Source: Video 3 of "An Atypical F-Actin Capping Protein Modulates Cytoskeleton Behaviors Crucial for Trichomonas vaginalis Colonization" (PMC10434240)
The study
The authors study the actin cytoskeleton of the parasite T. vaginalis. They pulled down actin-associated proteins and chose TvFACPα, related by sequence to the alpha subunit of F-actin capping proteins, for tests in vitro and in parasites.

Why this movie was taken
It is a cell-free assay with purified recombinant proteins, filmed by TIRF microscopy in flow cells. Parasite actin (10% labelled with Alexa Fluor 488) is green; His-tagged TvFACPα carries Alexa Fluor 555 (red). Nine panels: top row, 2, 4, 6 and 8 µM actin (control, with BSA), then 8 µM actin with the mutant Δ237–261 (label "TvFACP 237-261"), which lacks the predicted C-terminal actin-binding region; bottom row, 2, 4, 6 and 8 µM actin with TvFACPα; last position empty. Stated actin-to-added-protein ratio 20:1. The printed clock runs 00:00 to 14:45, apparently min:s; the legend instead says 10 s per frame over 10 min. Scale bars 10 µm; magnification differs between panels.

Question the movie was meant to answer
How does actin assembly over time depend on actin concentration, does adding TvFACPα or the mutant make any difference, and where is the red label found?

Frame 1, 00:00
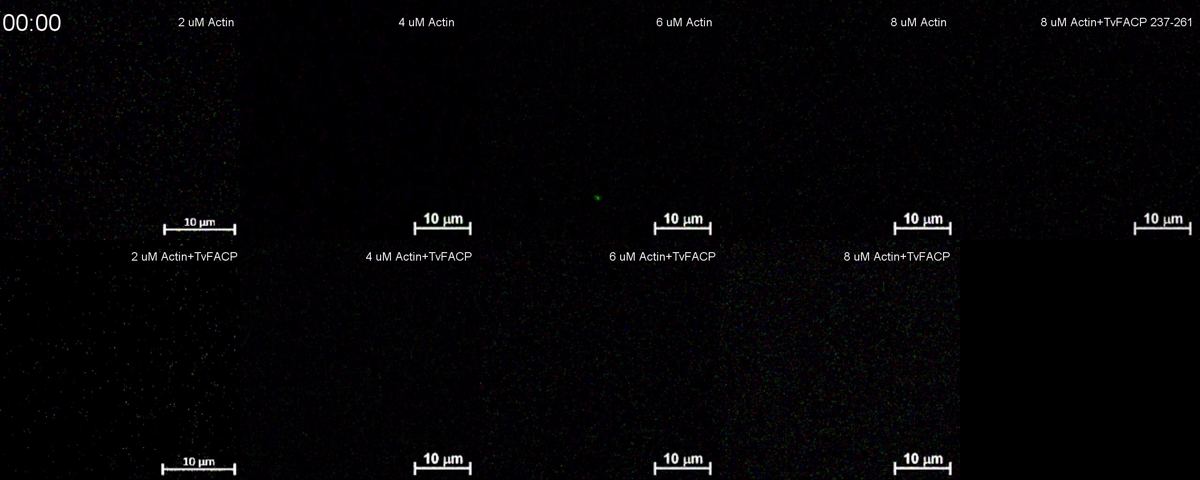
Purified Trichomonas actin is still essentially unassembled here. Monomers must first form small, unstable nuclei, a slow step that rises steeply with concentration; filaments then elongate from their ends wherever free monomer exceeds the critical concentration. With one actin in ten labelled, a filament held near the glass should stand out in TIRF, while freely diffusing monomers blur into faint background.

The 2–8 µM series tests that concentration dependence, and TvFACPα asks what a capping-protein relative adds. In other eukaryotes, capping protein is an αβ heterodimer that blocks the fast-growing barbed end, partly through C-terminal tentacles. TvFACPα is tested here as an α-type subunit alone, so capping cannot be assumed: it might also bind filament sides, affect nucleation or bind monomers. At 20:1, about 0.4 µM protein against 8 µM actin, simple one-to-one sequestration could remove only a small fraction of the monomer. Δ237–261 tests whether the predicted actin-binding tail is needed.

At 00:00 no panel holds a recognisable filament, and TvFACPα label marks no structure. The 6 µM control has one compact actin spot, perhaps a small aggregate or early seed. The fine speckle, slightly denser with 8 µM actin plus TvFACPα, looks like detector noise and is not evidence of early nucleation.

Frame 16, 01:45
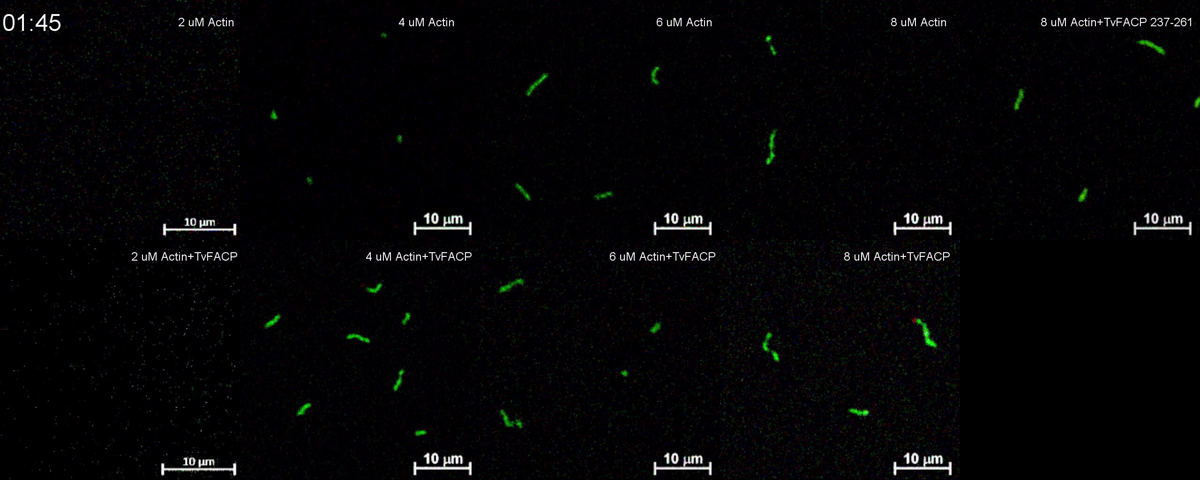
Actin has passed from nucleation into elongation at 4 µM and above, while both 2 µM panels remain without recognisable filaments, so nucleation or net growth is probably too slow there. Spots appear from 00:15 and many lengthen, reaching about 3–5 µm in the 6 µM control and 6 µm at 8 µM; the initial spot at 6 µM became a short filament, favouring a seed over an inert aggregate.

The clearest TvFACPα contrast is at 4 µM: actin forms about seven elongating filaments, against four small, barely growing spots in the control. This argues against strong sequestration or complete end-blocking and suggests help with nucleation or early stabilisation, though better surface capture could also contribute. At 6 and 8 µM filament numbers are similar with or without TvFACPα, and Δ237–261 also permits growth. These small fields cannot settle rates.

TvFACPα label sat on the tips of two 4 µM filaments at 01:15–01:30, and both barely lengthened meanwhile. The label is gone there at 01:45 but now marks one end of an 8 µM filament. End binding is likely, but polarity and capping remain unknown.

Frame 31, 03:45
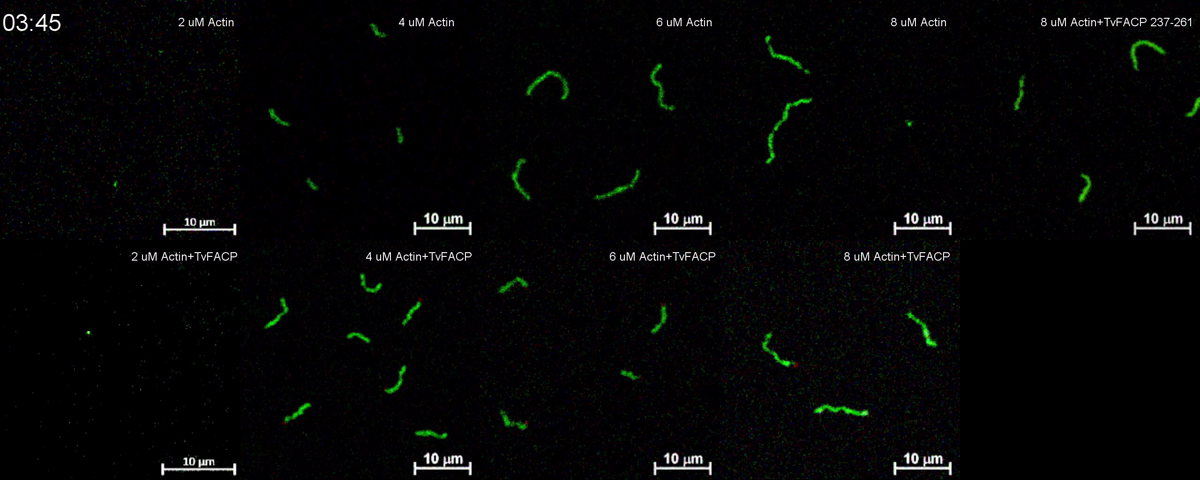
Elongation now dominates, and TvFACPα restrains it at individual filament ends. In the controls each filament grows mainly from one end, probably the barbed end: the longest at 8 µM keeps one tip in place while the other advances, from about 6 to 15 µm (roughly 4–5 µm/min by the printed clock). The 6 µM control filaments reach about 8–12 µm, whereas those with TvFACPα are only about 4–6 µm, one of them static with label at its tip since 02:45.

At 8 µM actin, TvFACPα label appears at one growing tip at 02:45, and that tip then barely advances. Another tip stays still while labelled from 01:45 to 03:15, then extends about 1 µm once the label is gone at 03:30, and a filament without tip label grows steadily, by 6–7 µm. This fits reversible capping of the growing end, though surface snagging or photobleaching could mislead.

With 4 µM actin, TvFACPα still gives more and longer filaments, so a nucleating or stabilising effect remains possible; but label already visits several of these tips, and the tips stop while it is there. Δ237–261 filaments also lag the 8 µM control, so loss of restraint is unproven. At 2 µM, only isolated, non-elongating spots appear.

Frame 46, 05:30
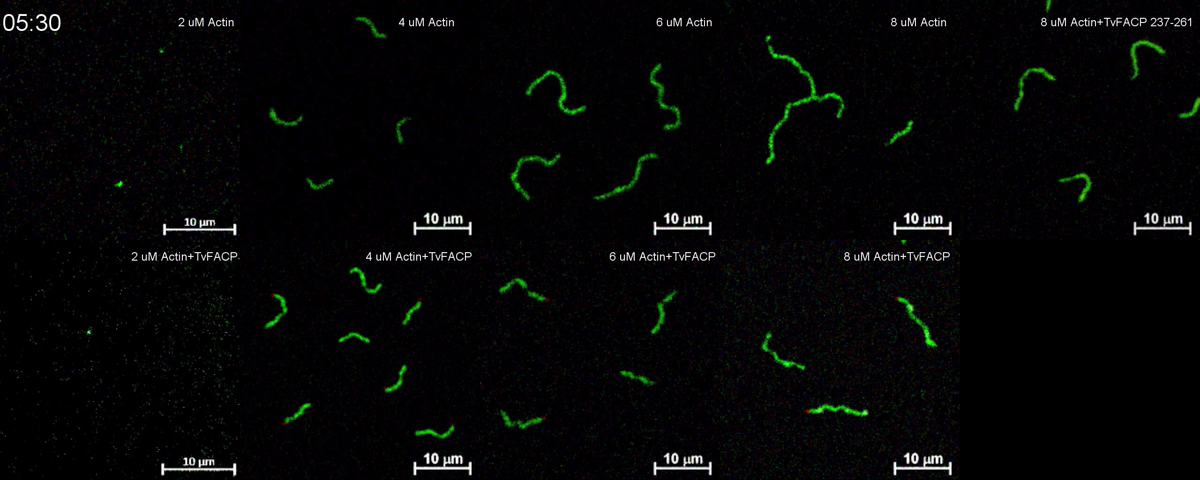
TvFACPα now looks increasingly like a reversible brake on elongating ends. With 8 µM actin, one tip gains TvFACPα label at 04:15, keeps it, and hardly advances afterwards. Another loses its label by 04:30 and then extends about 1–2 µm, while an unlabelled tip grows about 4 µm before label appears there at 05:30. The 6 µM filaments with TvFACPα add roughly 2–5 µm, and two of them then gain tip label at about 05:00–05:15 and pause, so end occupancy is intermittent; photobleaching could hide some bound protein.

In the 8 µM control, a new filament grows from a spot to about 6 µm, so nucleation continues. The two longest filaments there meet; this is probably an overlap, since no branching factor was added. The best Δ237–261 filaments gain 4–6 µm, consistent with weakened restraint, but others lag.

At 4 µM, control filaments have caught up in length. Five of the seven TvFACPα filaments now carry label at a tip; those labelled throughout do not lengthen, while others gain about 2 µm. They remain more numerous. At 2 µM, one control spot has become a rod of about 1 µm, and with TvFACPα there is only a spot.

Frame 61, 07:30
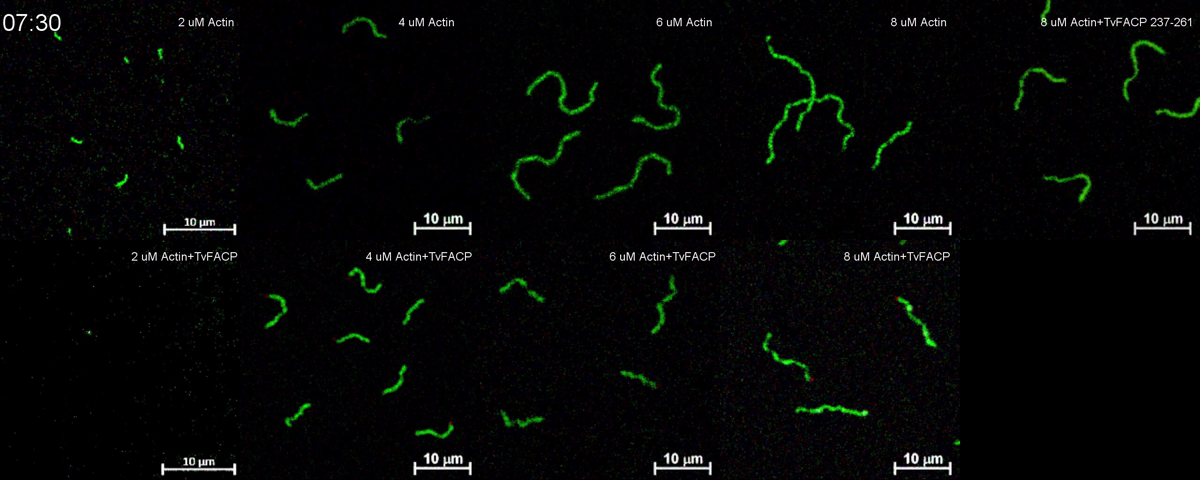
The unblocked actin keeps elongating, while TvFACPα holds the filament ends it marks nearly still. Most 6 and 8 µM control filaments add about 3–5 µm in two minutes, and one now extends well past the crossing, supporting overlap rather than branching.

With 8 µM actin, one TvFACPα-labelled tip waits until its label disappears at 06:15, then extends about 2 µm. Another advances about 2 µm, gains label at 06:15 and stops, and a third stays labelled and stalled. At 6 µM, two labelled filaments pause until their label goes at about 07:00–07:30, while an unlabelled one adds 2–3 µm. This release-and-stop sequence strengthens reversible end capping. At 4 µM, TvFACPα filaments scarcely change, while some control filaments gain 2–3 µm. Four of those TvFACPα tips lose their label together at 06:15 yet barely grow. Independent ends should not release in step, so some disappearances probably reflect imaging rather than unbinding.

All four established Δ237–261 filaments grow, by roughly 2–4 µm, so losing the tail probably weakens restraint, perhaps incompletely.

At 2 µM, control actin now forms several short filaments after a long lag, so this concentration evidently supports net growth. With TvFACPα there is still only a spot, which weakens my earlier suggestion of enhanced nucleation.

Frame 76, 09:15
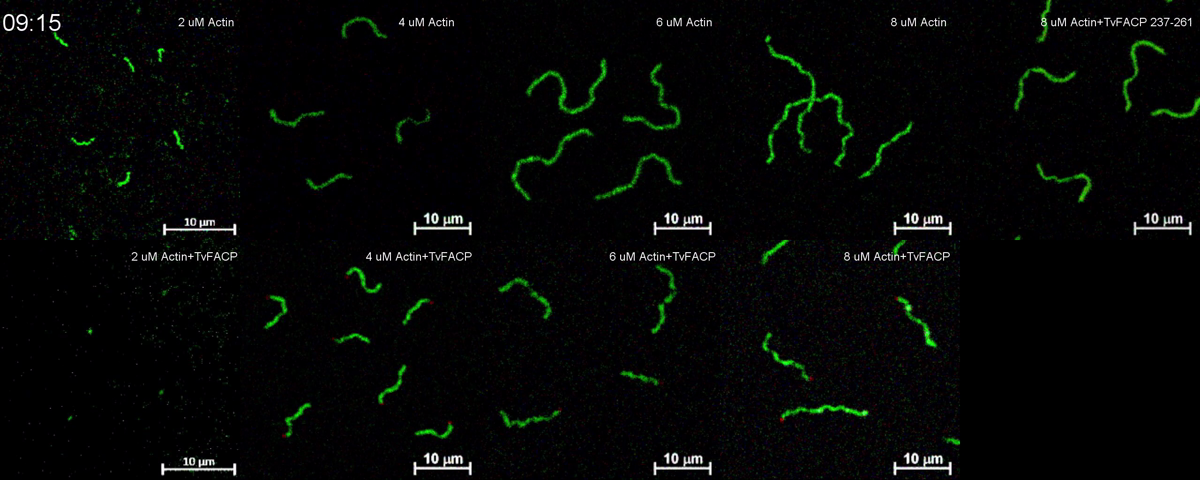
TvFACPα's hold on filament ends is intermittent, and growth follows its absence. With 8 µM actin, the filament released at 06:15 extends about 3 µm more, then stops at about 08:30–08:45 as TvFACPα label reappears on the growing tip. Two persistently labelled neighbours stay stalled, while a filament with no visible tip label grows about 4–5 µm into view. Repeated stopping on binding fits capping of the fast-growing, presumably barbed, end.

At 6 µM, three TvFACPα filaments without tip label for most of this interval gain about 3–4 µm, and one of them acquires label at about 09:00; a fourth keeps label at one tip and adds under 1 µm. At 4 µM, tips with persistent TvFACPα label do not lengthen, while two or three unlabelled ones gain about 1–2 µm, so the same rule holds across concentrations.

Most 6 and 8 µM control filaments still add about 2–4 µm, slower than early on, perhaps as free monomer falls. Δ237–261 filaments mostly gain 1–3 µm, so relief of restraint looks less clear here. At 2 µM, control filaments reach about 2–4 µm, but actin with TvFACPα forms only spots.

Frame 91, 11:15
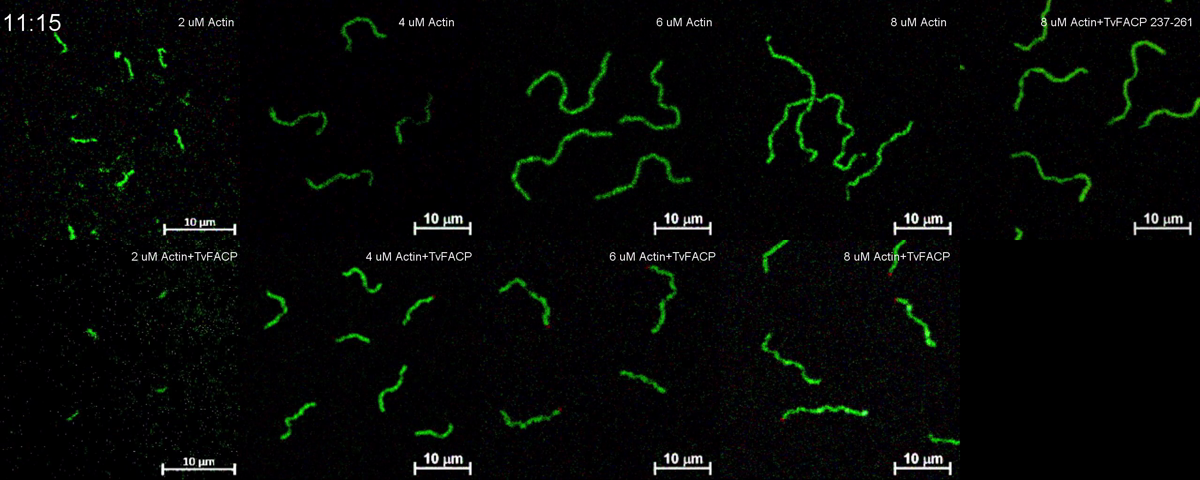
TvFACPα again acts as a temporary stop on filament ends, while unblocked actin keeps growing. With 8 µM actin, a tip labelled and stalled since 06:15 loses its label at 09:30 and gains about 1 µm, then almost stalls with no visible label; bound protein could be bleached or unlabelled, or the tip could be snagged. The filament that stopped at 08:45 keeps its label and stays still, as does another labelled neighbour, while a filament entering the field carries TvFACPα at its tip from 10:45. At 6 µM, the short filament loses tip label at about 10:00 and then gains about 1 µm, but the three longer ones now carry label and stop. At 4 µM, most TvFACPα filaments barely change, though one extends about 2 µm after losing label, and control filaments mostly gain about 2–4 µm.

Δ237–261 filaments mostly add about 3–5 µm, similar to the fastest 8 µM controls, so relief of restraint looks clearer than at 09:15. No mutant label marks a tip. A faint signal in its channel runs unevenly along these filaments; it could be weak side binding or channel crosstalk.

At 2 µM with TvFACPα, spots now lengthen to about 1–1.5 µm: assembly is delayed or slowed, not abolished.

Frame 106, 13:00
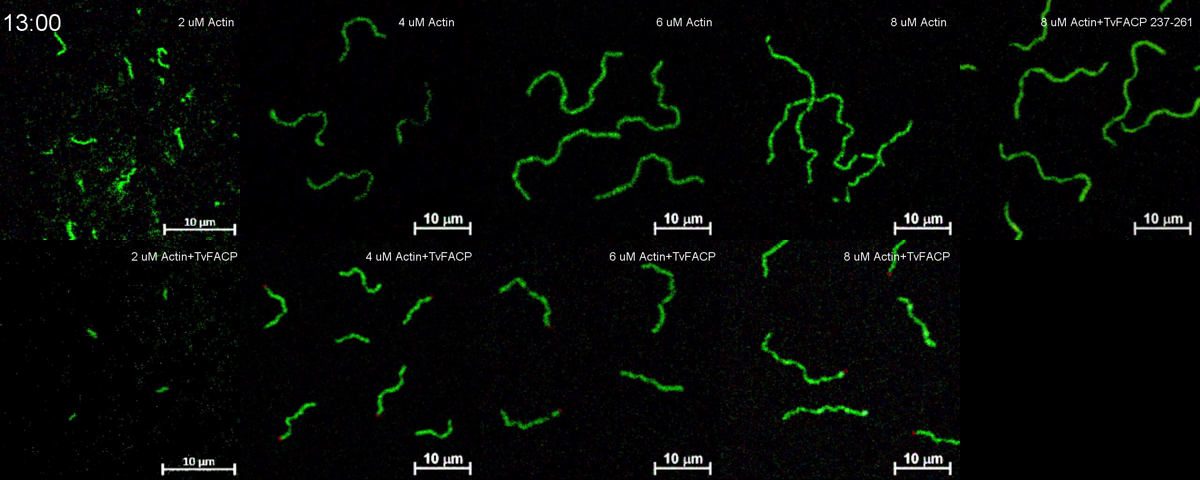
Filaments with free ends keep drawing on the remaining monomer, while TvFACPα occupies most of the ends that have stopped. With 8 µM actin, a filament with no visible tip label at 11:15 advances about 4–5 µm by 12:30, then halts with TvFACPα at that tip. Two labelled neighbours have not moved up to 12:45, and a third gains label at 11:30 and stops. These three lose their label together at 13:00, in a single image, so this may be an imaging change rather than simultaneous release. At the edge of the field, another filament grows about 3 µm and carries label at 13:00, too late to show whether it stops.

At 4 µM, TvFACPα stays on two stalled tips and appears by 12:30 on two more, which then hold still, so end occupancy continues to go with the stall. At 6 µM, two labelled filaments are static, while one without label gains about 3 µm, so capping remains incomplete.

Control filaments at 4–8 µM mostly add 1–3 µm. The long Δ237–261 filaments add about 3–6 µm, again supporting a need for the tail. At 2 µM, neither condition shows clear elongation; the denser control speckle could be short assemblies or just background.

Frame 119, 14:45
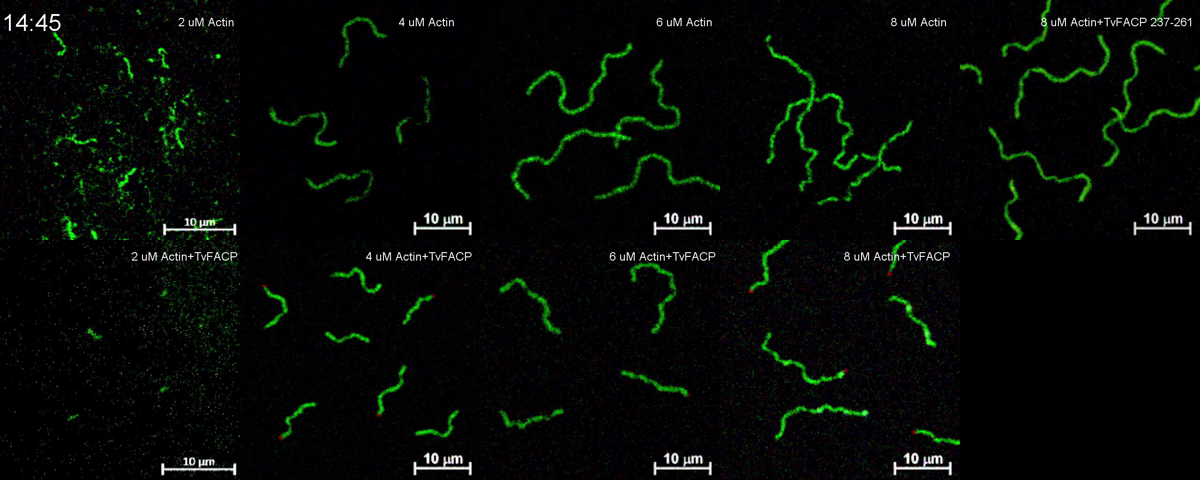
TvFACPα ends the movie as a reversible, end-specific brake on actin elongation, with no clear label along filament sides. At 4 µM, four filaments with labelled tips do not move, whereas the three unlabelled ones gain 1–2 µm. At 6 µM, one tip loses its label at about 14:00 and then grows 2–3 µm, and a filament already free adds 3–4 µm. With 8 µM actin, three labelled filaments, including the one at the edge, stay stalled; two that lost tip label at 13:00 stay still until about 14:00 and then gain about 2–3 µm, and another grows about 3 µm before carrying TvFACPα at its tip. The one-minute delay suggests that some bound protein is not seen. All this fits intermittent capping, presumably of barbed ends, although polarity was never marked.

Growth continues at some control ends, by about 1–4 µm. The long Δ237–261 filaments add 3–5 µm, so the tail probably matters for restraint. The mutant gives no tip label, only the faint, uneven signal along its filaments.

At 2 µM, persistent new actin spots line up beside control filaments, suggesting that some of the earlier speckle was real assembly. With TvFACPα, the few short structures scarcely change; the rising diffuse speckle is probably background. Enhanced nucleation remains unsupported.

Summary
Purified *Trichomonas* actin must nucleate before it elongates, and TvFACPα then makes elongation intermittent. At 00:00 actin was essentially unassembled. Filaments were growing at 4 µM and above by 01:45, but clear 2 µM control filaments appeared only at about 06:30–07:00. Control filaments grew mainly from one end, presumably the barbed end. The fastest early growth at 8 µM was roughly 4–5 µm/min by the printed clock, and later growth was slower, perhaps because monomer fell. The movie holds 60 distinct images, so the legend's 10 s interval would make every rate 1.5 times higher.

TvFACPα appeared at filament tips, not along sides, at 4, 6 and 8 µM actin and from 01:15 onward. With 8 µM actin, one tip lost label at 06:15, grew, regained it and stopped by 08:45, staying still until 12:45. Another lost label at 09:30, crept forward, grew until 12:30 and halted with label again. Across the tracked filaments, lengths did not change while a tip was labelled, whereas unlabelled filaments grew at about 1.0, 1.7 and 2.4 µm/min at 4, 6 and 8 µM. This fits reversible capping, although some tips stalled without visible label. By 14:45 most filaments with TvFACPα at 4–8 µM were shorter than controls, whereas Δ237–261 filaments reached 27–29 µm. At 2 µM with TvFACPα, actin formed only a few short structures.

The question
Largely answered. Higher actin concentration generally brought earlier assembly and longer filaments: compare the controls at 03:45, 07:30 and 14:45. TvFACPα restrained lengthening, most clearly at 6 and 8 µM from 03:45 and at 4 µM by 11:15–14:45. Δ237–261 filaments were closer to control growth by 11:15–14:45, after lagging early, so the C-terminal region is probably needed for full restraint.

TvFACPα label lay at growing tips; the intervening sequences link binding to pauses. The mutant marked no tip; a faint, uneven signal along its filaments could be weak side binding or crosstalk. Few filaments, one field per condition and unmarked polarity leave barbed-end capping, rates and loss of mutant binding unproven.

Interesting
First, stalled TvFACPα filaments did not visibly shorten over several minutes. Their other ends may lose subunits very slowly, or monomer may be sufficient to balance loss. Stability is fairly clear; its cause is uncertain, since surface attachment could contribute. Diluting or washing out monomer, with polarity-marked filaments, would test it.

Second, an α-type protein added without a β partner stayed on tips from under one minute to about seven. It may cap as a homodimer, as the malaria parasite's α subunit can (PMC8821504), but more transiently than conventional capping protein, which leaves barbed ends extremely slowly (PMC4660058). Several tips in one field gained or lost label in the same image, as at 06:15 and 13:00, more often than chance allows, so the apparent dwell times are not reliable. Single-molecule dwell times, bleaching controls and mass photometry would test this.

Third, late 2 µM control spots clustered beside existing filaments at 14:45. Filaments might fragment or promote nearby nucleation, but surface deposition is equally plausible. My confidence is low. Two-colour preformed filaments, followed by fresh monomer of another colour, would distinguish fragments from new assembly.

